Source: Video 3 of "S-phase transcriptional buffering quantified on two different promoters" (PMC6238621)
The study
The authors follow transcription of a single-copy cyclin D1 (CCND1) reporter gene, integrated in human HEK293 cells and driven by either the CMV or the CCND1 promoter, at different cell cycle stages. They test how trichostatin A (TSA), a histone deacetylase inhibitor, affects it.

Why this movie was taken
It is one of three live-cell movies made to follow transcription over time after adding TSA (100 nM in living cells). The gene here has the CMV promoter. Its mRNA carries 24 MS2 repeats, bound by transiently expressed MS2-CP-GFP (green). mRNA on the active gene appears as a bright green dot; in this system, replicated copies on sister chromatids can be seen as two dots. Widefield imaging; for presentation, the best-focus plane is shown at each time point, with deconvolution and bleaching correction described in the methods. One frame every 4 min, with the clock running from 13 to 57 min after TSA addition. No scale bar is visible in the supplied frames.

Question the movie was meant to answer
Does the number or brightness of transcription sites change over time under TSA, and if so, how and how fast?

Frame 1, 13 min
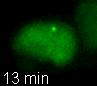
The CMV-driven CCND1 reporter gene is already transcribing in this cell. RNA polymerase II complexes travelling along it carry nascent transcripts, and each transcript folds its 24 MS2 repeats into hairpins that bind MS2-CP-GFP. This concentrates the coat protein at the locus, seen as one compact dot near the edge of the bright fluorescent body. That body is probably the nucleus: commonly used MS2 coat protein-GFP carries a nuclear localization signal and lights up only the nucleus (PMC9207383), and here a much dimmer crescent, probably cytoplasm, lies along part of its outside. The dot's brightness reports how much MS2-containing RNA is held at the gene, so it depends on initiation, elongation and release of finished transcripts together. The diffuse nuclear signal is probably mostly unbound coat protein, with some released mRNA. The adjacent cell is dimmer, as expected from uneven transient expression, and shows no distinct dot here.

TSA blocks histone deacetylases, so acetylation should build up and, in general, make chromatin more permissive. It can also change the acetylation of non-histone proteins, so its effect on this strong viral promoter cannot be assumed. The experiment asks whether dots appear, brighten or fade.

One dot means one detectable active site. The gene may be unreplicated, or it may have two sister copies that are unresolved, or one of them silent or out of focus. The cell has already had 13 min of TSA, so this is an early reference, not an untreated baseline.

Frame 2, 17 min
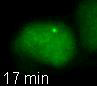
The reporter gene is still transcribing at 17 min after TSA, with no clear change in output. Its single site keeps about the same MS2-CP-GFP signal and stays near the same edge of the nucleus, and no second dot has appeared. The amount of nascent RNA at the locus is therefore roughly steady over these 4 min, probably because new polymerases start about as fast as finished transcripts leave. However, in other mammalian reporter systems, a transcript can stay at the gene for several minutes. Some of this RNA could therefore have been started before the previous frame, and a recent drop or rise in initiation might not show yet.

The locus has barely moved relative to the nucleus, as expected for a gene tethered within its chromosome's territory. So far TSA has had no visible effect on this site, though acetylation itself is not reported here and may already be rising.

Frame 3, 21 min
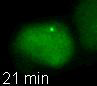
The reporter gene is still active at 21 min, and its output has not clearly changed. It remains a single MS2-CP-GFP dot, about as bright against the diffuse coat protein as before. The signal has now lasted through 8 min of observation, which makes it less likely that the dot is only leftover RNA from polymerases that started before the first frame. New initiation is probably still replacing the transcripts that leave, although slow release of finished RNA could also help to hold the signal up.

The locus has shifted slightly along the same edge of the nucleus. The nuclear outline has also changed a little, so the shift probably mixes small chromatin movements with movement of the whole cell. No second site has become detectable, and the dimmer neighbour still shows no distinct dot. If TSA is already raising acetylation, that has not yet measurably changed the nascent RNA held at this CMV-driven gene.

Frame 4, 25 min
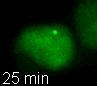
The reporter gene is still transcribing at 25 min, and its output has not clearly changed. The MS2-CP-GFP dot is as compact as at 21 min, and its signal is within about a tenth of the earlier level, so neither a loss of nascent RNA nor an opening of the locus is indicated. No second peak is resolved, so if the gene has already replicated, any two sister copies are still too close to separate, or only one of them is detectably active.

The locus has moved in the same direction as the whole nucleus, so most of its displacement probably comes from the cell shifting rather than from the gene travelling through the nucleus. Over the 12 min watched so far, TSA has neither shut off this CMV-driven site nor clearly boosted it, and the neighbour still shows no distinct dot.

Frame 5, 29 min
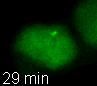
The reporter gene is still transcribing at 29 min, but its nascent RNA is now spread differently. The compact MS2-CP-GFP dot has become a short, oblique streak, with a brighter end toward the neighbouring cell and a dimmer extension toward the nuclear interior. Its peak is about a third dimmer than at 25 min while its total signal is nearly unchanged, so a similar amount of RNA now occupies a longer region.

One explanation is that two replicated sister copies are both active and have begun to separate enough to be partly resolved. Alternatively, one locus may be stretching as its chromatin loosens, or finished transcripts may be lingering beside it. Movement or a different focal plane could also elongate it, and no clean gap separates two peaks. Two active sites are therefore possible but not established, and a TSA effect is even less certain, because sister separation can occur without the drug. The neighbour still shows no distinct dot.

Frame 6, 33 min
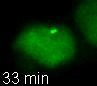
The reporter gene now holds clearly more nascent RNA than at any earlier time point. At 33 min, its MS2-CP-GFP signal is about one and a half times the level of 13–25 min, while the diffuse coat protein has changed little, so a general rise in fluorescence does not explain it. Both parts of the streak seen at 29 min have gained; the peak rose most in the dim extension, and the two ends are now about equally bright.

More polymerases probably started on the gene over the last several minutes, although slower elongation or release would also build up RNA there. The elongated shape has persisted, which makes a momentary motion blur less likely and fits two close sister copies that are both active. However, no clear gap separates them, so one enlarged site remains possible. Acetylation raised by TSA could favour initiation, but a spontaneous burst or better focus could look the same; one frame cannot show whether the rise will last.

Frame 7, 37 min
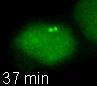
The reporter gene now appears as two active transcription sites. By 37 min, the elongated signal has resolved into two MS2-CP-GFP dots of similar brightness with a dim gap between them, still side by side near the same edge of the nucleus. Because the cell line carries a single integrated copy, the simplest reading is that the gene has replicated and both sister copies are transcribing, which would place the cell in S or G2. In mouse ES cells, paired MS2 dots like these matched replicated copies of a single transgene (PMC3351450). This strengthens the two-copy explanation for the streak at 29 and 33 min and weakens that of one enlarged site.

Each dot is about as bright as the single dot of 13–25 min, so the locus as a whole holds well over one and a half times as much nascent RNA as then. A second copy has therefore added about its own output; sharing one copy's RNA between two places would have left two half-bright dots. Most of that gain was already present at 33 min, so this step is mainly a separation. Chromatin motion probably moved the sisters apart, or the pair rotated into the image plane. Released transcripts beside one gene are less likely, but not excluded. TSA may have helped activate the second copy, but replication and sister separation can occur without it.

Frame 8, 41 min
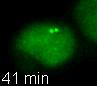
Both copies of the reporter gene are still transcribing at 41 min, with no clear change in output. The two MS2-CP-GFP dots persist side by side, similar in brightness and about as far apart as at 37 min, with a dim gap between them. Any small difference in brightness between them is within the variation between frames.

This persistence supports two sister copies, each held on its own chromatid and still renewing its nascent RNA. A loose cluster of released transcripts would be expected to disperse or drift away from the gene within minutes, so that alternative weakens further. The pair has shifted slightly together, keeping its spacing and orientation, as expected if cohesion keeps the sister chromatids close while the chromatin or the whole nucleus moves.

The rise seen at 33 min has been held, with no further clear increase since 37 min, and the neighbour still shows no distinct dot. Without an untreated cell, a TSA effect remains unproven.

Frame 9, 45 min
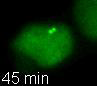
Both copies of the reporter gene are still transcribing at 45 min, but they now lie about a fifth closer together and the pair is tilted about 20° more steeply. The two MS2-CP-GFP dots remain distinguishable, with a less distinct gap, and they are still about equally bright, so neither copy has clearly gained or lost nascent RNA.

The nucleus has shifted a little and carried the locus with it, but its outline has not turned as much as the pair. The sister copies have therefore probably moved relative to each other, as expected if cohesin joins the chromatids while leaving nearby chromatin flexible. Tilting out of the focal plane could also shorten their apparent spacing. Closer dots thus do not mean that one copy is shutting down. Two-site activity has now lasted 8 min under TSA without a further visible rise.

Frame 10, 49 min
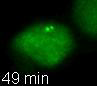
The two sister copies of the reporter gene are both still active at 49 min, but they now hold unequal amounts of nascent RNA. The MS2-CP-GFP dot nearer the neighbouring cell has lost between a fifth and a third of its signal since 45 min, while the interior copy is unchanged and the diffuse coat protein is nearly so. General loss of fluorescence therefore does not explain the drop. The total at the locus has fallen little, because only one copy weakened. Initiation at that copy has probably slowed while finished transcripts keep leaving. Sister copies could differ in this way if each recruits polymerases largely on its own, even in the same nucleus and under the same drug. A copy slipping out of the best-focus plane could also dim; the weaker dot has not visibly blurred, which gives that little support, but one frame does not establish a decline.

The copies have also moved slightly apart again, with a clearer gap and a shallower tilt. This reversal suggests that their closeness at 45 min was chromatin motion or rotation, not a lasting merger. So far, the higher output reached by 37 min has been kept at the interior copy, with no further sustained rise at either.

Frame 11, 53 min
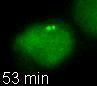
Both sister copies of the reporter gene are still transcribing at 53 min, and the one that weakened at 49 min has recovered. The copy nearer the neighbouring cell has regained a bright MS2-CP-GFP dot, about as strong as at 45 min. The interior copy's dot is slightly stronger than before, while the diffuse coat protein is little changed. Together they give the highest total so far, but only modestly above the previous level. The apparent slowing of initiation at the outer copy was therefore either brief or partly a focus effect. A new group of polymerases could probably refill a gene with nascent RNA within 4 min, but a copy returning to the best-focus plane would look the same.

The sisters have kept about the same spacing while their tilt has become shallower, consistent with cohesin-linked chromatids that can still turn relative to the nucleus. The interior dot may also be slightly broader, which could reflect this motion or more nascent RNA, and it shows no resolved third site. Output is fluctuating around the level reached when two sites appeared, with no progressive rise attributable to TSA.

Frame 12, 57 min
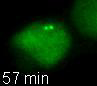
Both sister copies of the reporter gene are still transcribing at 57 min, the last time point, with nascent RNA back to a nearly equal share. The interior copy's MS2-CP-GFP dot has lost about a fifth of its signal since 53 min, while the one nearer the neighbouring cell is as strong or slightly fuller. The interior copy probably released more transcripts than it started in this interval, though focus could contribute; its size has hardly changed, so there is no sign of progressive decompaction under TSA.

The pair has moved with the whole nucleus, keeping its spacing and shallow tilt, as expected for chromatids still held together by cohesin.

Over 44 min, this CMV-driven gene went from one detectable site to two, resolved by 37 min and both persisting for 20 min. Its main gain came at 33 min; from 37 min on, the locus held roughly 1.6 to 2 times the early signal, about what a second equally active copy would add, and output then fluctuated without a progressive rise. TSA has thus not silenced the gene here, but one cell without an untreated control cannot separate drug-induced activation from replication, sister separation or spontaneous bursting.

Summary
RNA polymerase II transcribes the CMV-driven reporter gene, and each nascent transcript binds MS2-CP-GFP through its MS2 repeats. The dot's brightness therefore reports RNA held at the gene, set by initiation, elongation and release together. The bright body around it is probably the nucleus. From 13 to 25 min after TSA, one site stayed active with roughly steady signal, so new transcripts probably replaced those leaving. At 29 min the site became elongated with little change in total signal, and at 33 min it held about one and a half times the early level. By 37 min it had resolved into two dots, each about as bright as the original one. Because the gene is single-copy, these are most simply replicated sister copies, both active, in a cell in S or G2. Both persisted to 57 min. They drew closer at 45 min; the copy nearer the neighbouring cell alone weakened at 49 min and had recovered by 53 min. Their continued proximity fits cohesin-linked chromatids. Focus changes could explain some fluctuations, and the movie does not show when replication occurred.

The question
The movie answers partly. The number of detectable sites rose from one (13–25 min) to two, through an elongated stage at 29–33 min, with clear resolution at 37 min that lasted to 57 min. The transition took about 12 min. The summed signal rose mostly between 29 and 33 min and then stayed at roughly 1.6 to 2 times the early level, about what a second equally active copy would add; neither dot then brightened progressively. TSA therefore did not visibly silence this gene. Whether it caused the second site is not answered: replication, sister separation, bursting or focus could each contribute, and there is one active cell, no pre-drug frame and no untreated control. The two companion TSA movies, which start later, do show sites brightening several-fold over about 40–50 min, one with a single dot and one with a pair, but they are also untested against untreated cells.

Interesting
1. The sister copies change spacing and tilt within minutes (37, 45, 57 min) yet stay close. Cohesin may hold them while local chromatin flexes, although in human G2 cells its loop extrusion also helps resolve sisters (PMC10425840). The movement is clear, but its cause is uncertain. Tracking in 3D with a DNA label at the locus, with and without cohesin depletion, would test this.

2. One sister's signal weakened at 49 min and recovered by 53 min while the other did not fall. Sister copies may initiate independently despite sharing a nucleus; in mouse ES cells, however, paired transgene dots could vanish together (PMC3351450). Confidence is low, since it is one frame and focus could mimic it. Fast z-stacks with both dots quantified, checking whether their fluctuations correlate, would test it.

3. The active gene stays near the edge of the probable nucleus throughout. A strong viral promoter may be working near the usually repressive periphery. The position is clear in projection, but closeness to the lamina is a guess, and in one companion movie the active site lies well inside the nucleus, so an edge position is not required. Labelling lamin and measuring 3D distance in active and silent cells would test it.

